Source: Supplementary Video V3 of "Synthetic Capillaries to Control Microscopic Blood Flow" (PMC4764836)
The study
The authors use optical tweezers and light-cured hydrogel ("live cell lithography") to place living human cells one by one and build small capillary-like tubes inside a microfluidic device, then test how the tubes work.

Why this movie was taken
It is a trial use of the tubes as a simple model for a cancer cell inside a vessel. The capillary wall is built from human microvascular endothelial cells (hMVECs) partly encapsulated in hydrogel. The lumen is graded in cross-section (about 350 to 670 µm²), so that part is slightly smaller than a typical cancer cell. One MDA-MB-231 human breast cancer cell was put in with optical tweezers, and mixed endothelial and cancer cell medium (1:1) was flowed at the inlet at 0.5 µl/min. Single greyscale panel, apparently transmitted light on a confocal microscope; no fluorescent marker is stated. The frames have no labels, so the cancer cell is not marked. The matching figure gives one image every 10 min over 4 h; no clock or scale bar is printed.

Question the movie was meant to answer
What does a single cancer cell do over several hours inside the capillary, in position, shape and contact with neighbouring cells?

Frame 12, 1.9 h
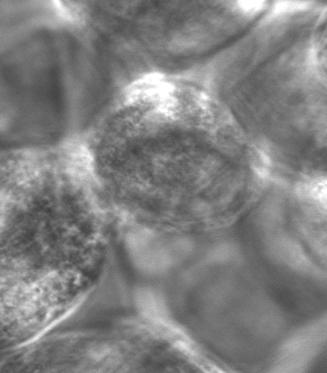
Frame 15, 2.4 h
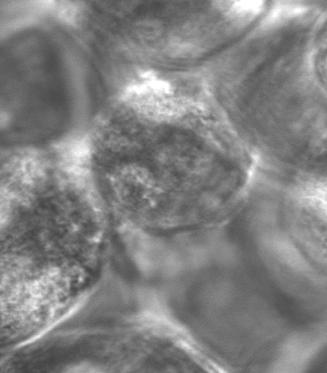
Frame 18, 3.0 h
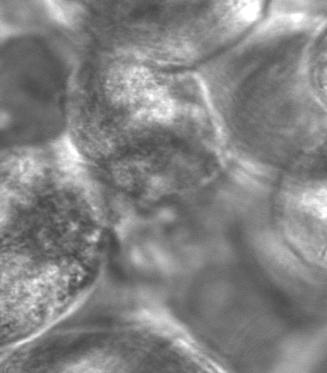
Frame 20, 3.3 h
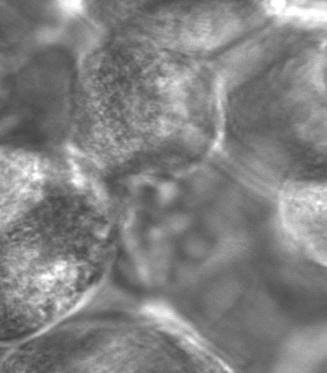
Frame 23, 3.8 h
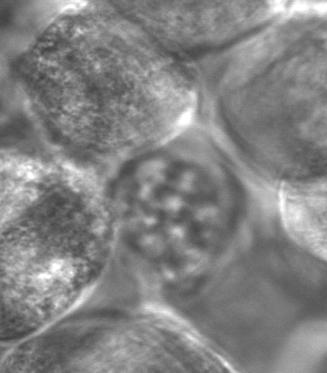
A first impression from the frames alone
A second, knobby cell takes the vacated niche behind the moving cell. Seen: pale lobes are visible behind the retreating rear from about 1.9 h, stay there, gain a shared edge by about 3.1 h and form a rounded, cell-sized body by 3.5 h that fills more of the gap by 4.0 h. Inference: a cell at another depth rises or spreads into the space as the first cell leaves, so one cell replaces another in the niche. It may instead be a stationary cell uncovered or brought into focus, or material left by the retreating rear. It bears on the question because this cell could be the cancer cell.

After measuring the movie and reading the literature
Knobbly body uncovered behind a moving cancer cell
In one movie, as a breast cancer cell crept along an artificial capillary it uncovered a blurred, knobbly body already lying in its place, which then changed pattern and looked larger in the last 40 minutes; whether that body moved in, changed shape or only came nearer to focus is untested.

This is one event in one movie. A z-stack and a label are needed to decide it, and neither exists here. A test of simple uncovering could be run, and it came out against that account as the whole story.

The movie follows one MDA-MB-231 cell in a capillary of endothelial cells. The authors colour the moving granular cell as the cancer cell in all six panels of Fig. 6. The lobed body behind it is therefore another object, which they neither mark nor mention.

The body is real in the pixels. It reaches roughly 340 µm² by rough hand outline, while the cancer cell does not shrink, so left-behind material is a poor explanation.

Was the body already there? Its left and lower edges are visible at 1.4 h, as soon as the cancer cell clears that spot. The lower edge then stays within 6 px until 3.1 h, while the cancer cell's rear retreats unevenly by about 50 px. The lobes keep their pattern, with correlations of 0.80-0.92. The body stays blurred throughout. The capillary was built with endothelial cells below and above the lumen, so a wall cell at another depth is a natural candidate. That identity is inferred.

The last 40 minutes are different. At frames 19-20 the whole scene jumps, and cells not touching the body change appearance, so some of the sudden rounding is probably optical or mechanical. But a body of constant final outline should have shown about 214 µm² at frame 13 and 257 at frame 19, where only 90 and 179 were outlined. In the steps from frame 20 to 24 the body changes 1.8-3.8 times as much as far cells, and in the final step far cells are at their usual level. Against a purely local change, body and far-cell changes correlate at 0.61 over 11 steps, and increased lobe contrast inflates the measure.

I therefore favour a pre-existing cell that is uncovered and then changes shape, position or depth. Entry of a different cell and pure refocusing remain possible. The lobes cannot be tracked reliably across the late frames. Death with blebbing has no marker.

The nearest known result is endothelial plugs beside arrested breast cancer cells in mouse brain at 24-48 h. Faster occupation after the tumour cell leaves would be new, but it is not shown. The other three movies contain no cancer cell.

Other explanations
1. Pure uncovering plus refocus of an unchanged cell, about 20%. For: stage/scaffold/appearance jump at frame 20; blur. Against: less lobed area at f13 and f19 than a constant outline predicts; large body change at 23-24 in a quiet scene.
2. A different cell enters the vacated space late, about 15%. For: outline grows 179 to 338 µm² from f19 to f24. Against: lobes and edge are there long before; no cell is seen entering. Lobe identity across frames 19-21 and 22-24 could not be tracked (0.54-0.70, near the null).
3. Left-behind cancer cell material, about 3%. Against: nearly cancer-cell sized, and the cancer cell does not shrink; a separating outline is seen from frame 21.
4. The lobed body is the cancer cell, about 2%. Against: the authors colour the moving granular cell red in 6 of 6 panels.
Cell death with blebs could be the cause of the late change under the best reading: lobes of about 2 µm by eye fit, hour-long stability argues against ordinary dynamic blebs (established knowledge), no marker exists.

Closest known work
Nearest: PMC6699134 (passages opened): endothelial plugs protrude into the lumen up- and downstream of breast cancer cells arrested in mouse brain vessels at 24-48 h; endothelial blebs also occur. Same: another cell occupies the lumen beside a tumour cell. Differs: in vivo, labelled, slower. Left as new, only if the body is an hMVEC that moved: occupation of the space within about an hour of the tumour cell leaving.
PMC4764836 (opened): same movie; body pictured, not described.
PMC4277486 (passages opened): endothelial cells cover arrested HeLa emboli in zebrafish; covering, not filling a vacated space.
PMC4266671 (passages opened): uveal melanoma cells intercalate into endothelium; the tumour cell takes the place.
PMC12376581 (passages opened): cancer cells shed fragments, mean 4.9 µm, and shrink; far smaller than this body.

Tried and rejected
- Whole-image drift as sole cause: rejected.
- My earlier leading account, uncovering plus refocus of an unchanged cell: lowered after the constant-outline and far-cell tests.
- Lobe tracking through frames 22-24: 0.54-0.60, near the null of 0.37-0.52, so no motion claimed.
- Automatic lower edge after frame 20 and automatic rear after frame 21: both catch the lobes themselves, not used. The uncovered areas at f23-f24 in a check are invalid for the same reason.
- Lobe peak counts: uninformative.
- Other movies as controls: different assay.
- One script failed with a syntax error.

